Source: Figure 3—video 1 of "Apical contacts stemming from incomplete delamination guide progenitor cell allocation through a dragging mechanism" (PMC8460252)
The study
Dorsal forerunner cells (DFCs) are a small group of progenitors of the zebrafish laterality organ (Kupffer's vesicle). They arise at the dorsal margin from the enveloping layer (EVL), the superficial extra-embryonic epithelium. The authors use live imaging and mechanical and genetic manipulation to ask how DFCs travel to the site where the organ forms.

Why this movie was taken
To follow DFCs and neighbouring EVL cells at the same time in one embryo. A wild-type embryo was injected with h2b-GFP mRNA, which labels all nuclei (white). Dorsal view, animal pole to the top; confocal z-stack maximum projections. Left: nuclei. Middle: nuclei with tracks overlaid. Right: tracks alone. Green: DFCs; red: dorsal EVL cells that stay in the surface layer. Dots mark tracked nuclei, lines their paths. Other nuclei are not identified by labels. The movie starts at shield stage (6 hpf), with images every 6 min; the printed clock runs from 0 to 182 min. Scale bar 100 µm.

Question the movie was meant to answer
How do the movements of DFCs and of the neighbouring dorsal EVL cells compare over this period?

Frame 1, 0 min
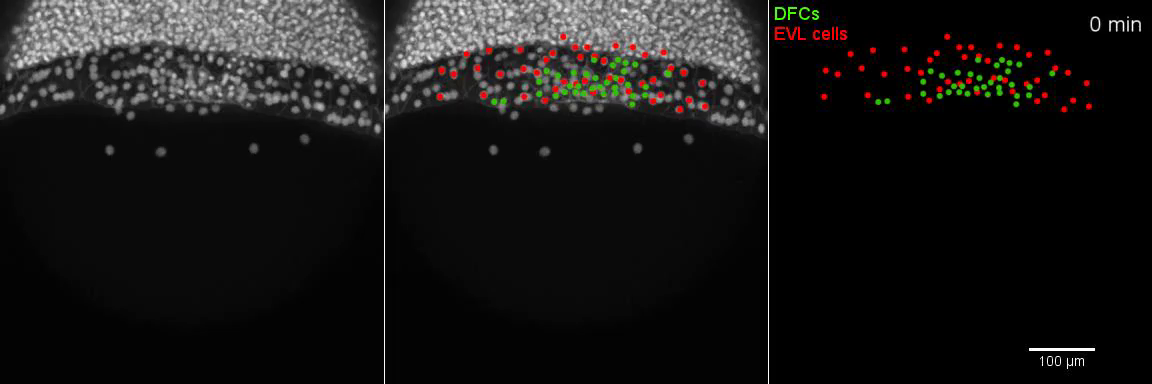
At shield stage the embryo is partway through epiboly, the spreading of its cell layers over the yolk toward the vegetal pole. The deep cells, which form the embryo proper, are the densely packed nuclei on the animal side. Beyond their edge lies a sparser belt that should contain the leading part of the EVL, a thin epithelium, and the DFCs beneath it. The unlabelled nuclei here, and the few isolated ones farther out over the yolk, are probably mostly nuclei of the yolk syncytial layer, which share one cytoplasm.

In other work, the EVL margin is tightly joined to this syncytium, whose contractile actomyosin drags the epithelium vegetally. DFCs form when dorsal marginal EVL cells constrict their apical surfaces and sink inward, keeping apical contacts with the surface layer. They travel ahead of the deep cells, and tracking them alongside the EVL tests whether they follow its movement or migrate on their own.

At this moment, most DFCs already form a compact dorsal group, with two lying apart to one side. Tracked EVL nuclei are more widely spaced and some overlie the group, as expected of flat cells covering it, though the projection hides depth. No paths have accumulated yet, so motion cannot be judged.

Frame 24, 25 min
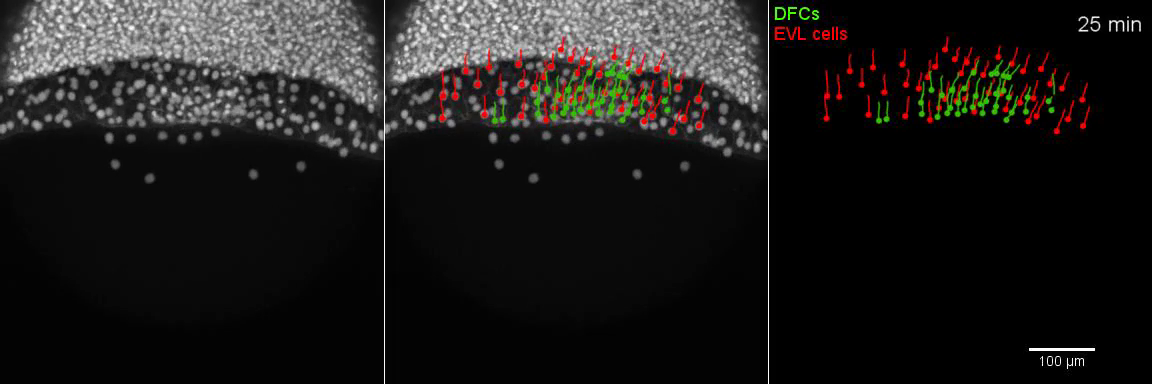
The EVL and DFCs are advancing toward the vegetal pole as one sheet, as epiboly spreads the surface epithelium over the yolk. Nearly all tracks are straight and parallel, and marginal DFCs and EVL cells cover similar distances, roughly 30 µm in 25 min. Even a shared sideways slant on one flank appears in both. The DFCs keep their compact arrangement, and the separate pair travels along too. Nearest the deep cells, DFCs and EVL nuclei both cover less, about 20 to 25 µm, so the match holds at each level of the sheet.

Such matched motion fits DFCs being towed by the EVL through their apical attachments, though independent migration at the same speed is not excluded. The deep-cell edge advances only 20 to 25 µm, so the belt ahead of it widens.

One outlying DFC breaks the pattern: it covers about 30 µm in the first 12 min, roughly twice as far as the EVL nuclei beside it, then is replaced by two adjacent tracked nuclei by 18 min, probably a division. The presumed yolk syncytial nuclei also keep their own pace. The isolated ones move about 20 to 40 µm, while a row of others emerges from beneath the margin in front of the DFCs.

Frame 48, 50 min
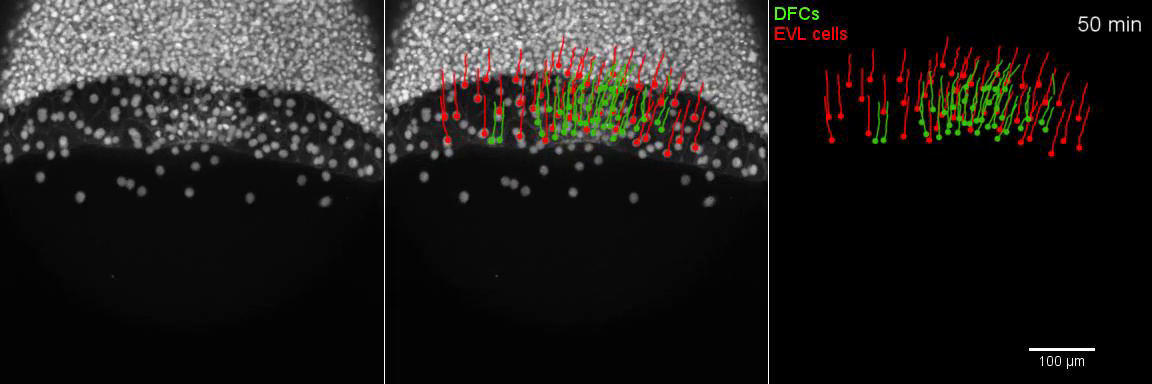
The EVL keeps spreading over the yolk at an almost unchanged pace, and the DFCs move and deform with it. Marginal EVL nuclei and the separate DFC pair each advance about 30 µm vegetally in 25 min, while EVL nuclei nearer the deep cells cover roughly 20 to 25 µm. The epithelium is therefore probably stretching along the animal-vegetal axis, as expected if it is pulled from its margin. DFCs show a similar gradient, with those on the animal side lagging, so the main group lengthens from about 55 to 75 µm. Matched speed at matched position strengthens the towing interpretation but does not prove it. The deep-cell edge still advances more slowly, widening the belt.

The presumed yolk syncytial nuclei behave differently: some emerge from beneath the margin and run ahead at up to about twice its speed, while neighbours lag. Their movement is therefore a poor readout of margin pulling. In other work, their vegetal migration requires intact microtubules [PMC12912265].

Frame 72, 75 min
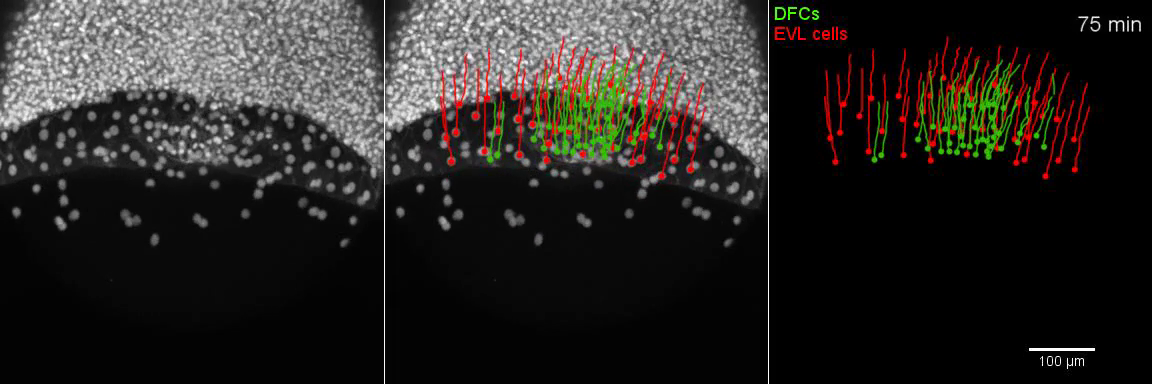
The EVL is still spreading at a steady pace and the DFCs still travel with it, though not in perfect lockstep. Marginal EVL nuclei advance about 30 µm in 25 min. Outlying DFCs keep close to this: the separate pair covers roughly 24 and 29 µm, against about 27 µm for the EVL nucleus beside it, and one member edges ahead of its partner. The leading DFCs of the main group gain only about 20 to 25 µm, so a small gap opens between them and the EVL margin. Their course remains vegetal, which still fits towing, but probably through attachments with some give, or from a part of the epithelium slightly behind its margin. Nuclei alone cannot show these contacts.

EVL nuclei near the deep cells on one flank now move almost as fast as marginal ones, so the stretching I inferred earlier is weaker there. The deep-cell edge also picks up to about 27 to 33 µm, so it hardly lags any more.

Ahead of the margin, the fastest presumed yolk syncytial nuclei run 45 to 75 µm and several fall into file, consistent with transport along shared microtubule tracks, while another merely matches the margin's speed.

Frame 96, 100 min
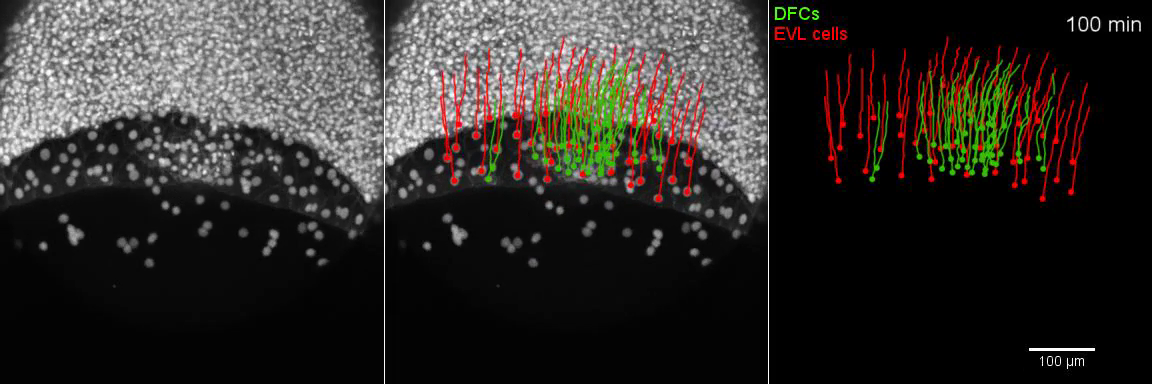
The EVL is still advancing and the DFCs have kept pace with it again. Marginal EVL nuclei move about 28 to 35 µm in 25 min. The leading DFCs of the main group cover about 28 µm and the outlying DFC on the far flank about 33 µm, so the gap that opened earlier has stopped growing. Only the separate pair keeps spreading apart, one member gaining about 30 µm and its partner about 20 µm. The earlier lag now looks like temporary slack, as expected of a compliant tether.

Tracked EVL nuclei near the deep cells also advance about 28 µm, so this dorsal epithelium is mostly translating, with little further stretching. The deep-cell edge near the DFCs matches it, so the belt there has stopped widening, while on the flanks the deep cells already move faster, up to about 45 µm.

The presumed syncytial nuclei move independently of both: leaders of one file nearly stall after about 88 min while followers pile into them, and another nucleus accelerates ahead, covering roughly 80 µm. Uneven microtubule-based transport probably explains this.

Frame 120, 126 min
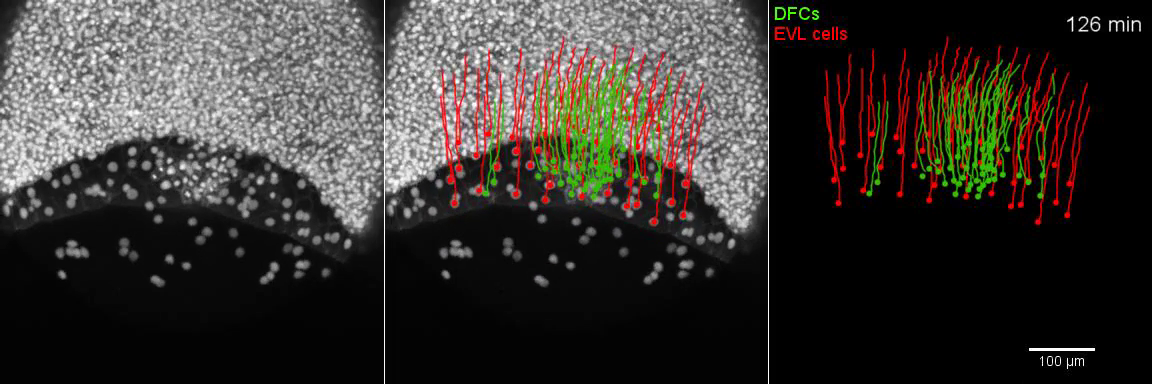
The EVL continues its vegetal advance at a nearly unchanged pace, and the main DFC group keeps up. Marginal EVL nuclei cover about 27 to 35 µm in this interval, and the leading DFCs about 31 µm. Cells of both populations follow nearly parallel paths, so sustained coupling still fits best.

The separate DFC pair again falls behind. Each member covers about 23 µm, so they have stopped spreading apart, while nearby EVL nuclei gain 27 to 31 µm. The EVL margin beside this pair also advances less and forms a slight cusp, with faint cytoplasm extending from the pair toward it. Perhaps their attachment holds back the margin locally, though nuclei alone cannot show this. Condensed, elongated nuclei appear briefly in the main group, probably dividing DFCs.

On the pair's flank, deep cells now advance about 45 µm against the margin's 30 µm, narrowing the belt. Some presumed syncytial clusters creep only 0 to 25 µm, so the margin gains on them, while another nucleus runs about 80 µm past them, again unlike either tracked population.

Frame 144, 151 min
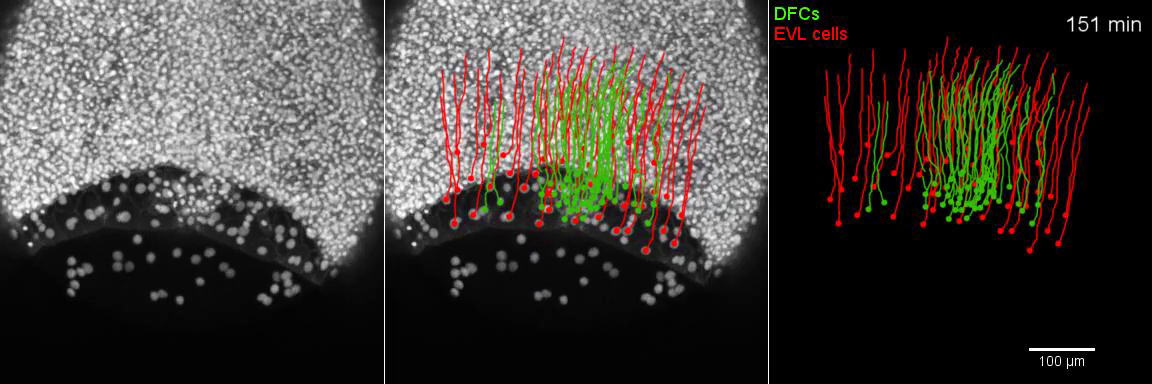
The EVL is speeding up on the far flank, and the DFCs move at the pace of the marginal epithelium around them. There, marginal EVL nuclei now advance about 40 to 45 µm in 25 min, and the outlying DFC covers roughly the same distance with the same sideways slant. Nearer the main group, marginal EVL nuclei gain roughly 38 to 41 µm and the leading DFCs about 35 µm. On the separate pair's flank the margin still gains only 30 to 36 µm. DFCs thus nearly match the local EVL speed, as towing predicts, although a slight turn of the embryo could add to both the gradient and the slant. EVL nuclei near the deep cells lag on the pair's flank, several gaining only 15 to 27 µm, so the epithelium is stretching again.

In the separate pair, the trailing cell gains about 32 µm and the leader about 24 µm, so the trailing cell is catching up: their earlier slippage is not a steady loss of contact.

Dorsal deep cells advance about 48 µm, gaining on the margin and closing on the rear DFCs. One presumed syncytial nucleus slips out from beneath the margin and runs ahead faster than the local epithelium. At the margin beyond the pair, condensed chromatin forms a plate at 138 min and separates in two by 144 min, probably a dividing surface cell.

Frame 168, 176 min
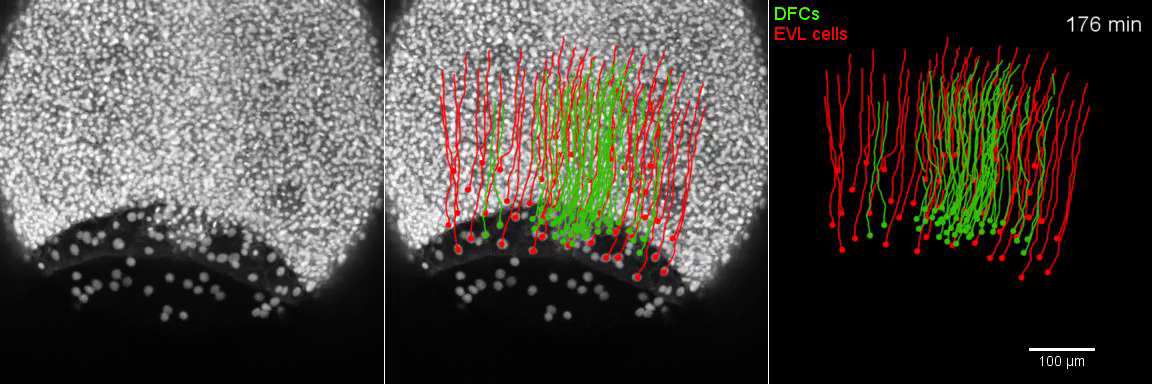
The DFC group is compacting while the EVL around it stretches, so the two no longer deform together. Marginal EVL nuclei advance about 40 µm in 25 min along the whole tracked front, because the separate pair's flank has caught up with the faster far flank, and the leading DFCs nearly match them at about 37 µm. Rear DFCs instead gain roughly 50 to 60 µm, shortening the main group from about 70 to 45 µm along the animal-vegetal axis. EVL nuclei farther back on the pair's flank gain only 17 to 27 µm, so that epithelium is stretching further and cannot be carrying the rear DFCs at its own level.

Dorsal deep cells advance about 55 µm, narrowing the belt and closing around the rear DFCs. Pushing from behind is unlikely to drive the leaders, which keep close to EVL speed, but deep cells could be hurrying the rear ones. Contacts between DFCs could also pull them forward; in other work, delaminated DFCs stay with the cluster through such contacts [PMC12316458].

In the pair, the leading cell covers about 40 µm and its partner about 33 µm, reversing the earlier catch-up.

Many presumed syncytial nuclei move only 20 to 35 µm, and the margin gains on them. Whole-embryo rotation should carry these too, so it cannot explain the full EVL advance.

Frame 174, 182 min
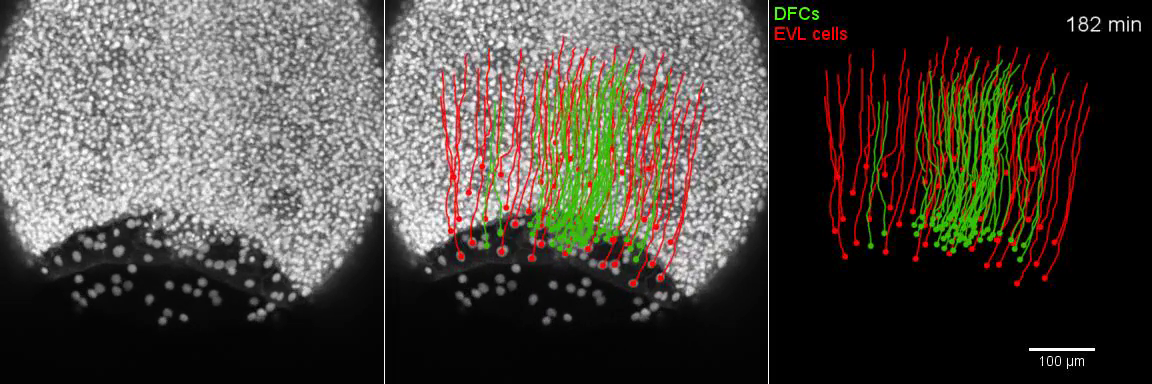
The EVL keeps drawing toward the vegetal pole in this last 6 min, and the DFCs stay with it. Marginal EVL nuclei and leading DFCs both advance about 9 to 12 µm, close to the previous rate. The leading cell of the separate pair gains perhaps 12 to 15 µm, but one interval is too short to call that independent motion. Deep cells gain about 12 to 15 µm. Syncytial nuclei advance anywhere from 3 to 14 µm, again less uniform than either tracked population.

Over three hours, leading DFCs have advanced roughly 220 to 230 µm and marginal EVL cells 235 to 265 µm on nearly parallel paths, and the DFCs remain grouped behind the margin. Local slack came and went, yet no tracked DFC is left far behind the group. This favours towing of the leaders by the spreading EVL, probably through apical contacts. The late compaction of the group, while the EVL kept stretching, shows that rear DFCs do not simply follow the epithelium over them. Matched paths alone cannot exclude active migration at the same speed; cutting the attachments or halting the EVL would test it.

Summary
During epiboly the EVL is spreading over the yolk toward the vegetal pole, and in other work its margin is pulled by contractile actomyosin in the yolk syncytium [PMC12912265]. DFCs form from dorsal EVL cells and keep apical contacts with that layer [PMC12316458], which could let it tow them. At 0 min most DFCs already form a compact group beneath the EVL near its margin, with a separate pair to one side. Through about 126 min, marginal EVL nuclei advance roughly 30 µm every 25 min and leading DFCs keep close to this, with brief slack around 75 min. Both populations then speed up, first on the far flank, reaching about 40 µm per 25 min by 176 min. Deep cells lag until about 50 min, roughly match the margin by 75 to 100 min, then gain on it and close around the rear DFCs. After about 151 min the main DFC group compacts along the animal-vegetal axis. At 182 min it remains grouped behind the margin. Presumed syncytial nuclei move unevenly throughout.

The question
DFCs and dorsal EVL cells move vegetally together on nearly parallel paths at similar speeds, and both accelerate late. The accumulated tracks at 100, 151 and 182 min show this best. The match is close but not exact: by 182 min marginal EVL nuclei have advanced about 235 to 265 µm, leading DFCs of the main group about 220 to 230 µm and the separate pair about 200 to 220 µm. EVL nuclei farther back cover roughly 175 to 235 µm. The populations also deform differently. The tracked EVL stretches along the animal-vegetal axis from about 90 to 160 µm, whereas the main DFC group lengthens from about 50 to 75 µm by 50 min, holds, then shortens to about 45 µm as its rear cells catch up. Leaders thus resemble the marginal epithelium, but late rear DFCs outpace EVL cells at their own level, perhaps through DFC contacts or the advancing deep cells. The movie answers the comparison clearly, but the mechanism only partly. Towing fits, but nuclei show neither contacts nor forces.

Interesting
First, the tracked dorsal EVL narrows by about a quarter, from roughly 400 to 300 µm between its outermost marginal nuclei, as flank tracks slant inward. The margin may be shrinking around the yolk as it passes the equator, or EVL cells may be converging. The narrowing is clear in projection, but its cause is uncertain because curvature and slight rotation could contribute. Membrane labelling and tracking on the curved surface would separate these.

Second, the separate DFC pair gains and loses ground on nearby EVL, and around 126 min the margin beside it is slightly cusped. A small cell group may be tethered elastically and drag on the margin. I am moderately sure of the slack but unsure of its cause. Imaging apical junctions and cutting them with a laser should show recoil.

Third, presumed syncytial nuclei run ahead, then stall and cluster while the margin gains on them. Uneven microtubule transport could explain this, though their identity is inferred. A syncytium-specific nuclear label, live microtubule imaging and local depolymerisation would test it.

